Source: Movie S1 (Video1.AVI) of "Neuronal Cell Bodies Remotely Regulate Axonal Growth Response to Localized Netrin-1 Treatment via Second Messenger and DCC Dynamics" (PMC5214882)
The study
The authors grow embryonic day 14 mouse cortical neurons in two-compartment microfluidic devices, with cell bodies on one side and distal axons reaching the other through microchannels. The guidance protein Netrin-1 can be added to either compartment or to both.

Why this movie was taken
It is part of the axon elongation measurements, at 5–6 days in vitro. Brightfield, 40x objective, no fluorescent marker; distal axons and growth cones are filmed in the axonal compartment. Four columns, labelled Control, Axonal Netrin-1, Somatic Netrin-1 and Global Netrin-1 (both compartments); the dose is 1.0 µg/ml. Each column has two panels, apparently two separate fields of the same condition (not stated). Eight frames, 10 min apart; each panel has its own clock, apparently time after treatment, starting at 21–26 min and ending at 91–96 min. White scale bar in each panel, length not given.

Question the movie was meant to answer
How do distal axons grow over this period in each condition, and does the place where Netrin-1 is applied make a difference?

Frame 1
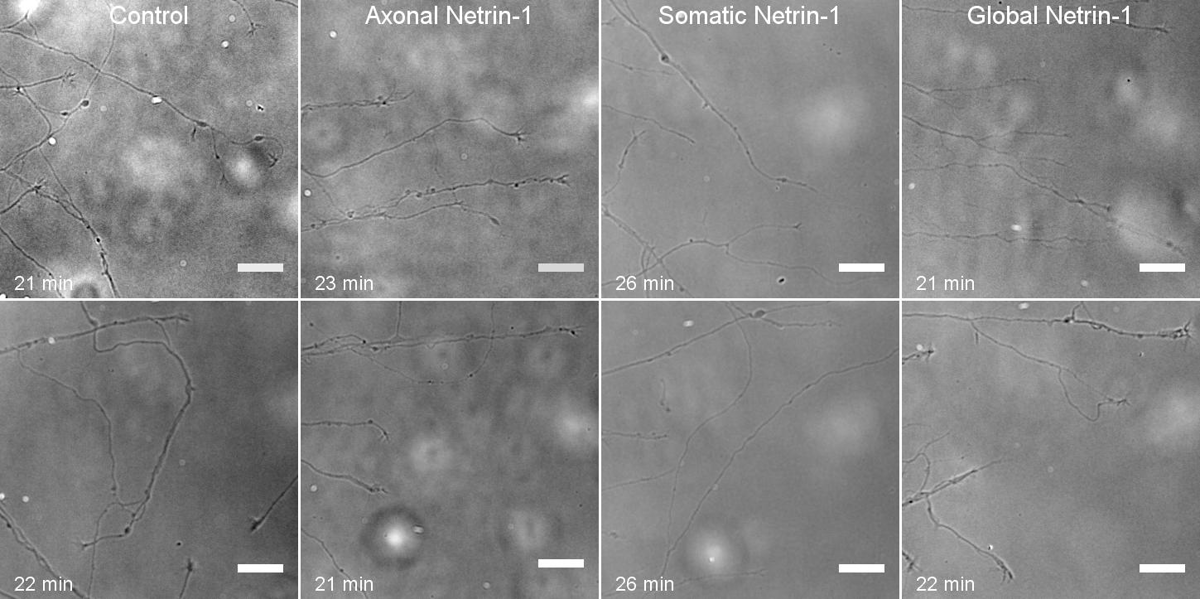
These are the far ends of cortical axons, cut off fluidically from cell bodies that lie beyond the microchannels and out of view. Each axon is a microtubule-filled shaft ending in a growth cone, whose actin-based filopodia and lamellipodia probe the substrate. The axon lengthens when the cone advances and microtubules and membrane, much of it shipped from the soma, consolidate behind it. In other work, Netrin-1 acts through receptors such as DCC to reorganise growth-cone actin and stimulate local translation. The experiment asks whether Netrin-1 must act at the cone, can act from the soma through a signal relayed down the axon, or does more when both ends receive it.

About 21–26 min into treatment, all four conditions have intact, continuous axons, many with free tips in view, so growth can be followed. Several tips carry short, splayed processes, as in the control and global fields. Small swellings along the shafts are probably varicosities or clustered cargo. Some axons run together or cross, and one control axon bends sharply back, so paths already vary without added Netrin-1. With no pre-treatment frame, present differences in length or density cannot be credited to Netrin-1; only tip displacement from here on can be compared.

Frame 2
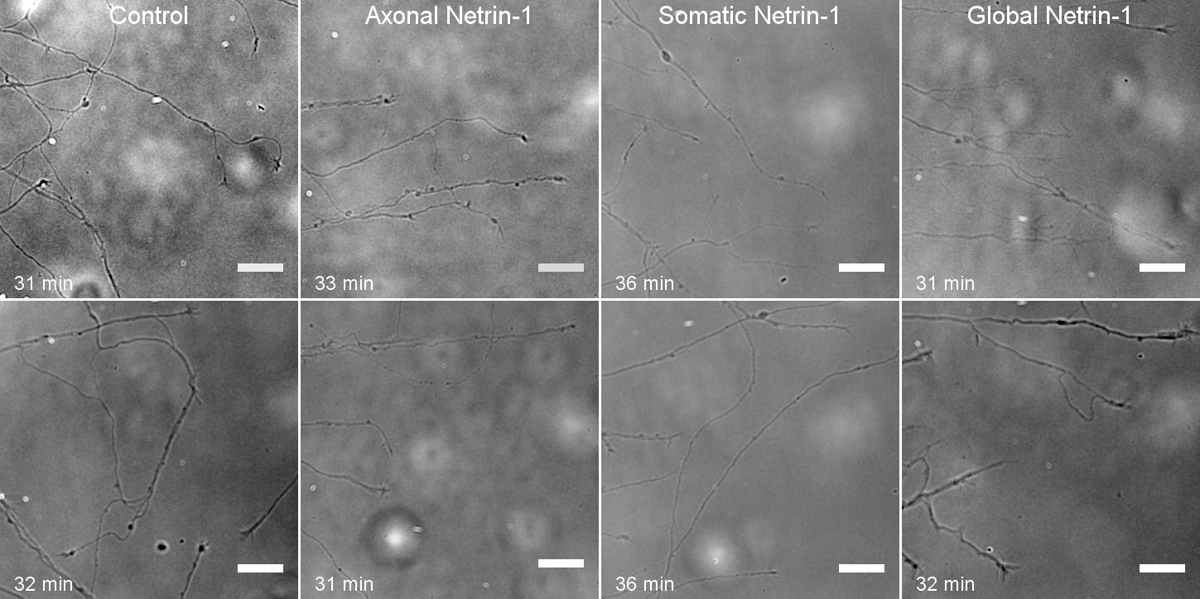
Growth over these ten minutes is uneven from axon to axon, and Netrin-1 is not required for it. In control, the upper field's horizontal axon makes one of the largest steps, about half a scale bar, bringing its cone almost to another axon's shaft. The lower field's tips also push forward, including the one climbing from below, and the axon hanging from the top of the upper field lengthens. With somatic Netrin-1, several tips gain a little ground, among them the axon along the bottom of the lower field, although its cone touched no added Netrin-1. With axonal Netrin-1, most tips hold and one withdraws its leading processes, but a curved lower-field tip extends by about a third of a scale bar, so exposed cones can still advance. With global Netrin-1, the leading process of the thick upper axon in the lower field passes its splayed cone and leaves the field.

Two other axons in that field look thicker: one along the base of its thin leading process, and the looped axon where its two strands meet. Filling with microtubules and membrane, or adhesive zippering, could do this, but the whole panel gains contrast in this frame, so neither is secure. These few small steps cannot yet rank the conditions.

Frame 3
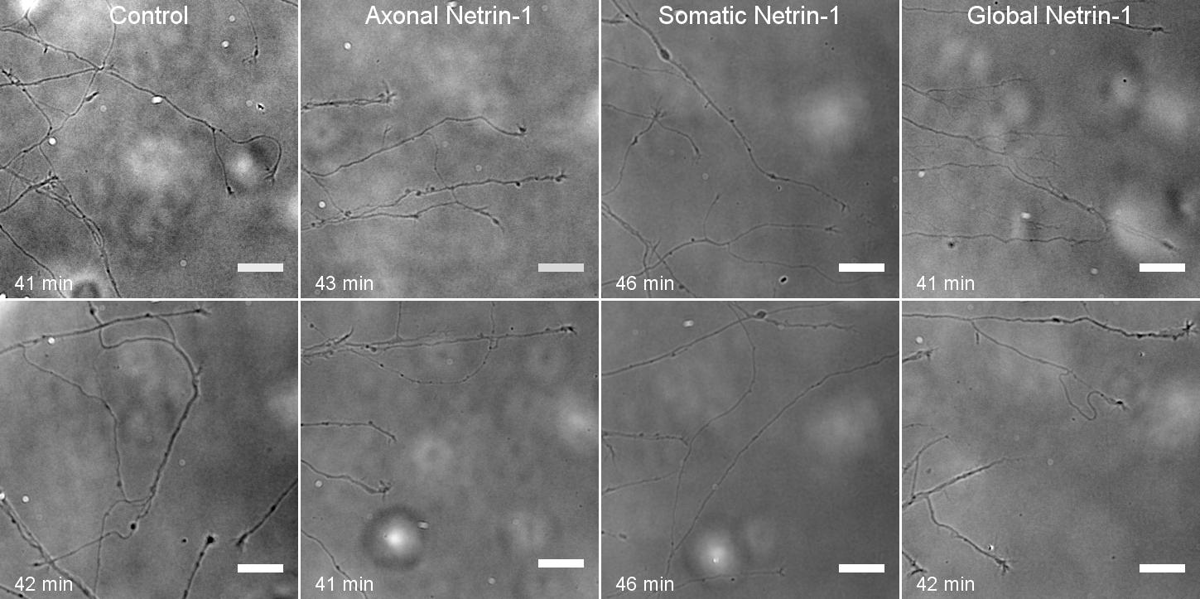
Control and somatic-Netrin-1 axons keep advancing, while most leading tips touched by Netrin-1 hold position, so Netrin-1 at the cone is not what sets growth here. In the lower control field, the lower-left tip makes one of the longest advances, crossing a bundle on its way; in the upper field, the horizontal axon's cone reaches another axon and pushes filopodia over it. In the upper somatic field, two tips extend well beyond their former positions and a third cone reaches a neighbouring shaft. This is compatible with support from the cell-body side, though control growth prevents crediting Netrin-1.

Axonal-Netrin-1 tips mainly bend and respread, so their cones are active without much net gain; one exception is a cone that comes forward along the bundle at the edge of the lower field.

Global axons are mostly remodelling. In the lower field, a curved side strand straightens, probably under tension, and the thin leading process of the axon beside it lengthens. The thick upper axon's cone spreads filopodia but barely moves. The looped axon's cone stays put while its shaft bows into a sharper S-bend, which suggests slack rather than the tightening expected of zippering.

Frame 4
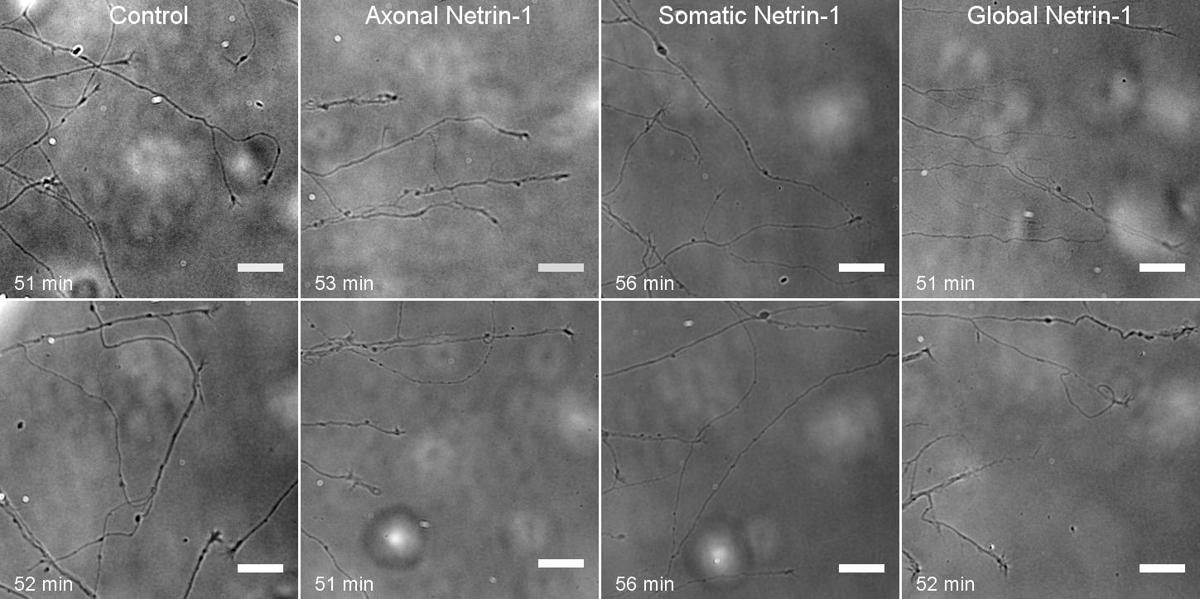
Axons whose cones meet no added Netrin-1 still gain the most ground. With somatic Netrin-1, both fields now show advance: in the upper field the long axon extends until its cone meets a neighbour's tip, which has also come forward, and in the lower field three tips lengthen. Two fields moving together fit a signal or supply from the soma, but control axons grow too: one pushes a splayed cone past a crossing in the upper field, and two lower-field cones close in on each other.

With axonal Netrin-1, several splayed or curled cones become compact and streamlined with only small gains. They are probably switching from probing to consolidating around their microtubules, though brief pausing would look similar. One lower-field shaft sprouts fine side processes behind its tip, filopodia or early branches.

With global Netrin-1, some upper-field tips creep forward. The looped axon throws a small extra coil of shaft just behind its cone, which stays put. Shaft is probably accumulating behind a stalled cone, which fits the slack reading, though the coil could also be a distal stretch that has begun to turn back. On the thick upper axon of that field, the shaft buckles into tight kinks behind its cone, again as if it held more length than it can keep straight.

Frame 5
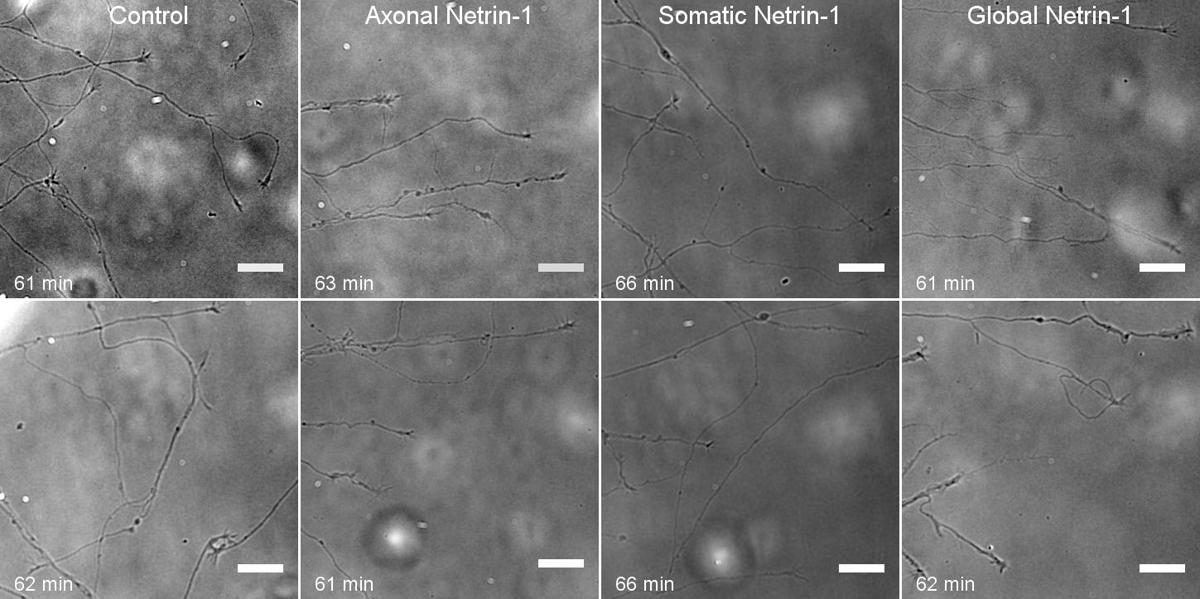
Control axons still elongate without added Netrin-1, and two now meet. In the lower field the converging cones touch and share a broad, looped, veil-like ending. Adhesion between their filopodia and membranes probably holds them there, though simple overlap is possible; contact can halt advance independently of guidance protein. On the curved axon nearby, two short side processes lengthen outward, and a bend beside a swelling straightens, suggesting tension.

With somatic Netrin-1, the two upper-field cones that had met now cross: the second tip runs on with splayed filopodia and the long axon's cone passes beneath it, so contact did not stop either. A lower-field axon also lengthens. This keeps the soma-to-tip reading alive, but the control's steady growth still limits it.

With axonal Netrin-1, upper-field tips mostly hold, but a side process from one shaft grows almost to the neighbouring bundle, and lower-field tips edge forward, so local exposure does not block growth.

Most global tips gain little, although one thin upper-field branch lengthens by about half a scale bar. The looped axon's coil opens into a larger arc whose fine end crosses the straight strand, while the original cone stays put. That strand also looks thicker, so added shaft may now be heading back along it rather than merely lying slack.

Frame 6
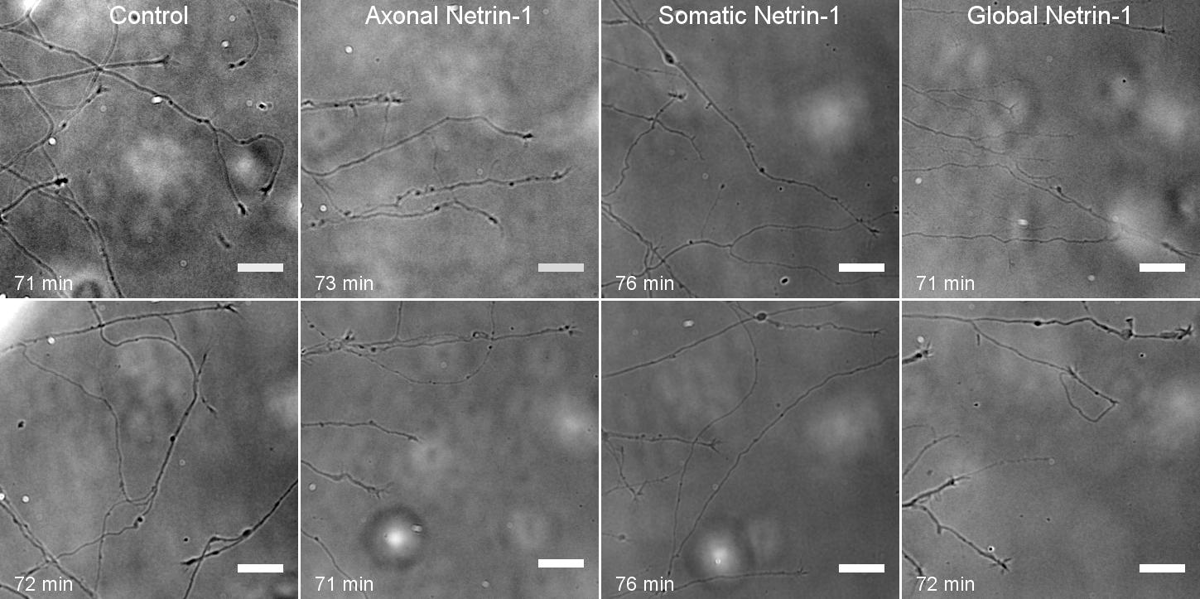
Control contact resolves with passing rather than collapse. In the lower field, the axon arriving from the side sends its tip across its partner and out beyond the crossing by nearly one scale bar. The axon from below bends to lie along that shaft and ends near a dark swelling, probably its compacted cone. Contact therefore did not halt both, as I had thought it might; adhesion probably lets each use the other as a track. The sharp bend on the neighbouring axon rounds off, consistent with a released adhesion. The horizontal axon in each control field also advances.

With somatic Netrin-1, lower-field tips lengthen again and the upper field's second tip reaches the field edge. Axonal-Netrin-1 leading tips make mostly small gains, but the side process from one upper-field shaft now bridges to the neighbouring bundle.

With global Netrin-1, a leading process in the upper field reaches the edge, while the thick lower-field axon gains an upright process and a swelling where its shaft had kinked. On the looped axon, the coil disappears, the original tip shrinks to a spike, and a splayed, cone-like structure sits back near the start of the straight strand. The axon has probably turned and grown back along itself, taking up the slack; withdrawn shaft and a swelling moving backward are less likely.

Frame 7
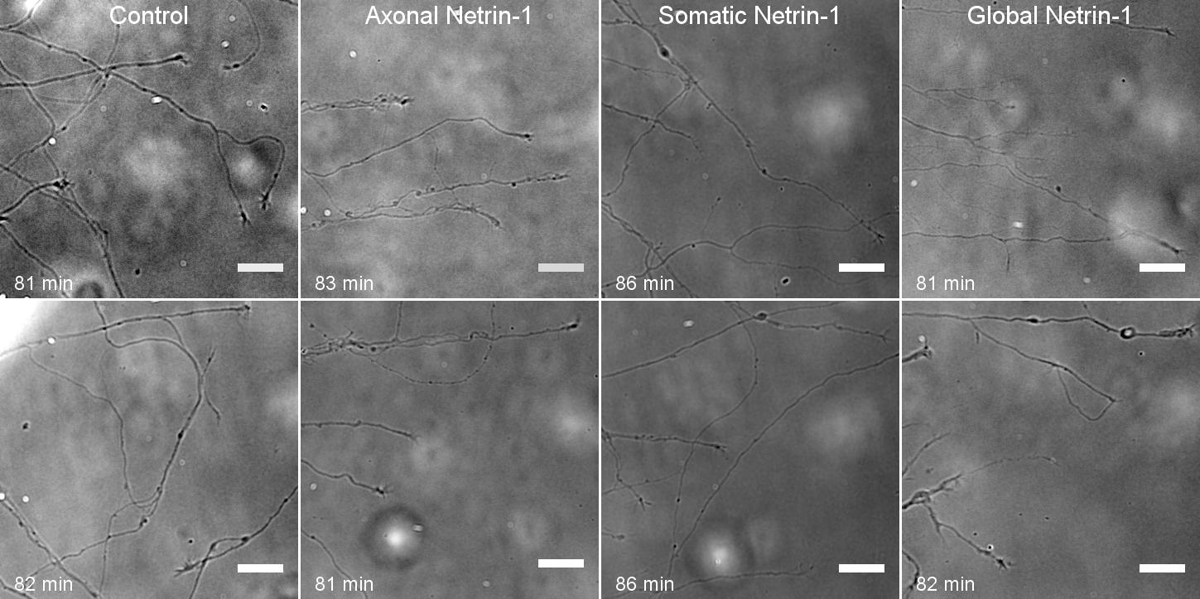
Control axons keep elongating without Netrin-1. In both control fields the horizontal axon advances again, and the lower one's splayed cone becomes compact as it gains ground. In the upper field another cone, climbing from the lower left, reaches the crossing of several axons. At the lower contact, the passing tip respreads its cone and edges on while the strands stay together, supporting tolerated contact rather than collapse.

With somatic Netrin-1, one upper-field cone reaches the long axon's shaft and the long axon itself extends, while lower-field tips gain modestly. With axonal Netrin-1, leading tips again make only small gains. A dark, cone-like swelling that had been creeping along the lowest upper-field axon now moves about two-thirds of a scale bar, with a second strand visible behind it. It is probably a follower axon using the first as a track, so an exposed cone may travel well on another axon.

With global Netrin-1, the reversed cone on the looped axon moves about 0.4 scale bar farther toward the axon's origin, while the loop behind it keeps its shape; this strengthens the turn-back reading. The thick lower-field axon keeps a splayed cone, but loses its upright process and shows a rounded, bright-centred swelling there, perhaps a tight shaft loop or pooled membrane. No treatment clearly outpaces control.

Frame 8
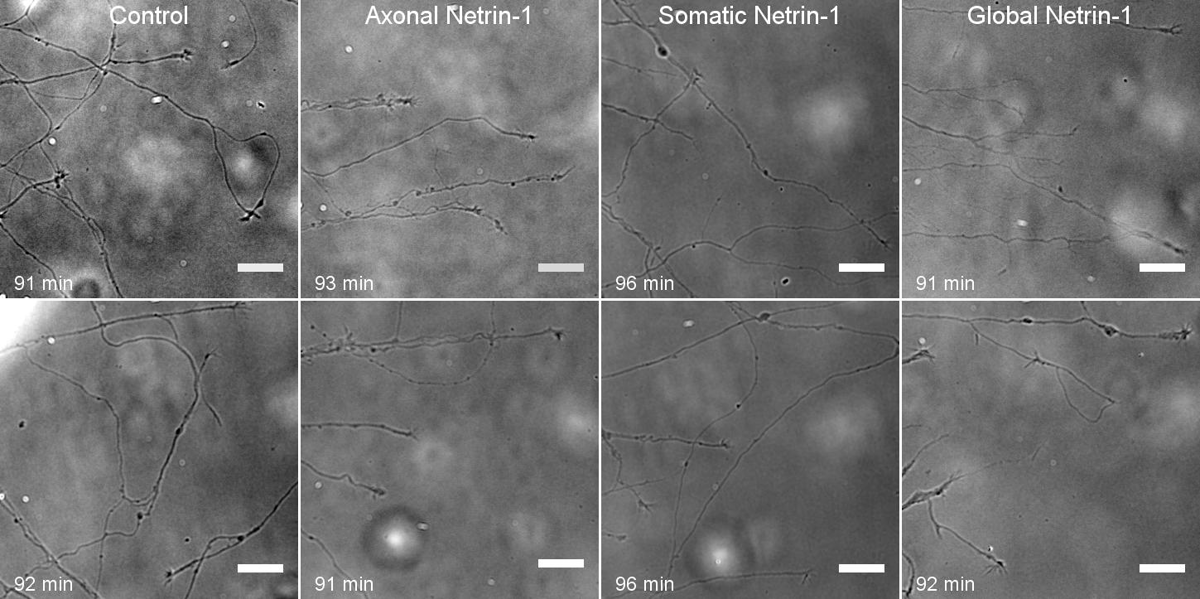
Control axons end with contact and pausing as well as growth. In the upper field, two branches of one axon converge into a shared dark, splayed ending, probably held by adhesion, while the horizontal axon barely moves. In the lower field, the horizontal axon's shaft holds position as its compact cone spreads filopodia, a pause rather than a clear retraction. At the lower contact, the passing tip advances again by about a third of a scale bar, and the strands behind it stay joined around the swelling, so contact has not stopped this axon.

With axonal Netrin-1, the lower field's thick upper axon retracts by about a third of a scale bar; most tips hold, and the follower cone spreads filopodia with a small gain. With somatic Netrin-1, most gains are small, but one cone now extends past the long axon's shaft, and a lower-field tip reaches the field edge and appears to join another axon.

With global Netrin-1, the looped axon's reversed cone moves another 0.4 scale bar back along its own path and splays filopodia ahead of it, as an active cone does. The thick lower-field axon keeps its cone spread while its shaft swelling moves backward by a similar distance. A fine branch below appears shorter.

By eye, no site of Netrin-1 application clearly outpaces control across these few fields; ranking them needs measured displacement of many tips.

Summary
Distal cortical axons lengthen when growth cones gain traction and shaft consolidates behind them, probably as microtubules and soma-derived membrane move in. Between about 21 and 91–96 min, control axons advanced without added Netrin-1. The upper field's horizontal axon gained about two and a half scale bars, the lower field's gained a little over one, and a lower-field neighbour gained more than two while meeting another axon near 62 min and passing it. Somatic-Netrin-1 axons advanced similarly: two upper-field axons gained about two scale bars, one of them leaving the field, and several others gained one to one and a half. Axonal-Netrin-1 cones kept reshaping, but free leading tips gained about half a scale bar at best and one drew back by 93 min; a probable follower cone moved about one and a half along another axon. Global-Netrin-1 leading tips mostly held. Growth there came from thin branches, one extending about a scale bar until 82 min and then shortening, and from a looped axon whose tip apparently turned and grew back along itself. Advance, pausing, retraction and reversal thus coexisted.

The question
The movie answers this partly. Comparing 21–26 with 91–96 min, control and somatic-Netrin-1 tips gained most, while free tips under axonal or global Netrin-1 gained little. The 61–66 min frames already show this pattern. Application site may therefore matter, with less net advance where free cones met Netrin-1, but the follower, branches and reversed cone show that exposed cones can still move. No site clearly speeds growth beyond control. In other work, bath Netrin-1 at 250 ng/ml for 4 h lengthened embryonic day 14 mouse cortical axons at 5 days in vitro (PMC5645936); this shorter movie at a higher dose does not test that. The axonal–global difference is too small to rank by eye. Two apparent fields per condition, tips leaving view, differing axon density and no pre-treatment frame prevent a causal claim. Many measured tips from independent devices are needed.

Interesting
1. Axons can pass each other after contact. At the lower-right control crossing, a tip continues beyond it (62–92 min) while its partner ends on its shaft; two somatic-Netrin-1 cones meet and cross (56–66 min). The "curved axon" may also be two axons: its supposed side processes end as an X-shaped crossing. Contact may be tolerated, and shafts may serve as tracks. Confidence: fairly high for passing, moderate for the X. Test: label neurons in two fluorophores and block NCAM or L1.

2. The global looped axon coils (52–62 min), then a splayed cone appears on its straight strand and moves toward the axon's origin by about 0.8 scale bar (72–92 min), a pace like the fastest control tip. The tip probably reversed, using its own shaft as a track, rather than simply stalling. Confidence: moderate, with one axon; a backward-moving swelling or a second axon remains possible. Test: membrane and microtubule plus-end imaging at short intervals.

3. On the thick global axon, one swelling drifts backward steadily by about 0.9 scale bar over the movie, and a second forms where the shaft kinked (52–72 min), rounds up (82 min) and moves back (92 min), while the cone stays splayed. They could be returning cargo or membrane, or surplus shaft packed into a loop. Confidence: moderate for the movement, low for the cause. Test: image mitochondria, vesicles and membrane together, with transport inhibited.

